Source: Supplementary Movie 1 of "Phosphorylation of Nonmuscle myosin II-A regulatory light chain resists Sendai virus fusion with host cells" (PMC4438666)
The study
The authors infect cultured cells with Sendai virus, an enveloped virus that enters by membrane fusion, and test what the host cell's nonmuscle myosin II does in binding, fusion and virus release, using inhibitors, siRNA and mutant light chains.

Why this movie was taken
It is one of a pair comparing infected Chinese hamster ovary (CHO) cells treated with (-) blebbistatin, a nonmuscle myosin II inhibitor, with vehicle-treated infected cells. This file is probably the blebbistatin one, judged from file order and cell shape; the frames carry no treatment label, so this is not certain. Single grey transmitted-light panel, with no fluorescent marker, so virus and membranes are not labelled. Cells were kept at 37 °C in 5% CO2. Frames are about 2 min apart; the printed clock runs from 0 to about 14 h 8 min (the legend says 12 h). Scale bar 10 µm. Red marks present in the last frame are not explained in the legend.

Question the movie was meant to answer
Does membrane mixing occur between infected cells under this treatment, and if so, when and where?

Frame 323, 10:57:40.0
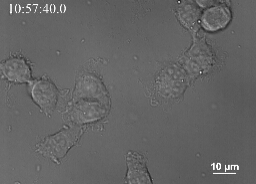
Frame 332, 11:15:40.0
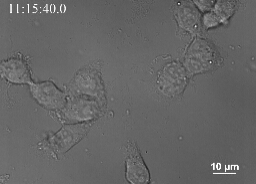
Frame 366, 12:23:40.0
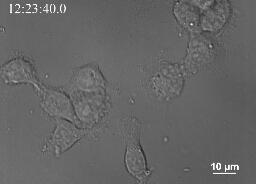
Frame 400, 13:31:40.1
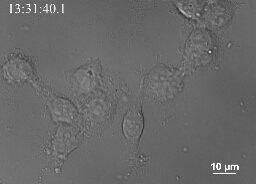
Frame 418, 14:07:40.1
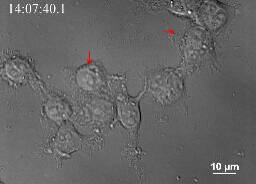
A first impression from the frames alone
Sustained loss of the cell-cell boundary in the left pair, about 11-12 h after virus addition. Earlier blurred boundaries in this movie came back within tens of minutes. This pair had a dark dividing line at 10:23-12:07, but shows two nuclei in similar granular cytoplasm with no clear line from about 13:05 to the end. The timing suits newly made HN and F at the surface, and the authors' arrow points at the upper cell. Overlapping thin sheets remain possible, because the nuclei do not approach each other and no labelled cytoplasm is available. A true syncytium is the more interesting reading because it would form with a slack, myosin-inhibited cortex.

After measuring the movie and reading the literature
Faded cell border does not show fusion
The dark line between two virus-infected cells fades in the last hour of the movie, but a weaker curved border stays measurable until about the last 15 minutes, and the same pair had equally weak borders twice before and regained them, so the fade alone does not show that the cells merged.

Did two neighbouring infected hamster cells become one in the last hour of the movie? The decisive test, exchange of labelled cytoplasm, cannot be run: the movie has no label, no depth series and no later frames. What follows concerns one pair.

The cells began apart and met at about 3.5 h. The dark line between them then came and went. Late in the movie its depth falls from about 20 grey levels to 7-9.5, near the texture inside the cells, while a neighbouring border stays at 16-19 and overall sharpness holds. That part of the observation is real and local.

A straight-line score misses curved borders, so I repeated the test with an arc facing the partner cell. The border is then stronger than a same-frame control in every frame from 386 to 409. Only in the last eight frames, about 14 minutes, does it sink to the control level. The loss is therefore shorter than reported, though real at the end. The same pair had two earlier weak spells of similar depth, and both were followed by a strong line: 2 of 2 completed spells reversed, and the third runs into the end of the file.

The likeliest cause is shape. When the pair covers more ground the line is weaker (rho -0.46, frames 130-240), and in the last hour it fades with the lower cell's outer edge (rho 0.70). Two results do not fit simply: the upper cell's outer edge grows stronger as the line fades (rho -0.66), and the coupling is weak in other periods. Overlap of thin margins is an inference, and a role for blebbistatin is untested.

The companion movie, probably vehicle-treated, helps less than I first thought. One touching pair there later crawls apart. A straight score barely sees its border, but the curved score sees it in most frames. It shows that short misses occur in unfused cells, not hour-long fades.

The authors claim membrane mixing in this movie, and their labelled assays show more mixing with blebbistatin. Newly made wild-type Sendai fusion protein normally needs an added or special protease (PMC3944018), and trypsin is described for the mixing assay but not the time-lapse. Cleaved protein at 24 h keeps the case open. The clock reads 13-14 h, not 11-12 h.

I put separate cells at about 72% and some form of fusion at about 17%. The fusion claim is the paper's own; this pair does not establish it. Two-colour cytoplasmic dyes would decide.

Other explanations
1. True cell-cell fusion (about 17%, hemifusion or small pore included). For: 30 MOI; blebbistatin raises lipid and content mixing in labelled assays; the arrow marks this pair; border at null in frames 410-417. Against: a border measurable to frame 409, two earlier reversals, fixed nuclear spacing. Newly made wild-type F needs a trypsin-like protease (PMC3944018); trypsin is described for the content-mixing assay but not for the time-lapse. F1 is present in 24 h lysates, so active F is not excluded.
2. Local focus or display effect (about 8%). Against: neighbouring border and field sharpness steady to frame 417. For: the upper cell rounds while the lower one flattens, so one focal plane cannot serve both.
3. Failed division giving two nuclei (about 3%): this pair began as two cells that met at about 3:35.

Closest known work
PMC4438666 (opened): nearest; same cells, virus and drug, and claims membrane mixing in this movie. What remains new here is only the check that this pair's border fade is incomplete until late and had reversed twice before; no new biology.
PMC3944018 (opened): wild-type Sendai F needs trypsin-like proteases; differs in cells and aim, no blebbistatin.
PMC2797395 (opened): myosin IIA opposes and IIB drives lamellipodium extension; no virus and no cell-cell border.
PMC7244324 and PMC8472861 (not opened, abstracts only): viral fusogen and actin; henipavirus syncytia.

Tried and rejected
My first vehicle-movie control (straight score at texture level in an unfused pair): withdrawn as strong evidence, since the null there was high and a curved score does find the border in most frames. Straight score taken as complete loss of border: rejected, it misses curved borders. Texture SD as a mixing test: undecided. Background null after frame 246: contaminated. Global focus loss: rejected. Frame 418: set aside as differently rendered. Footprint in frames 248-306: segmentation failed.

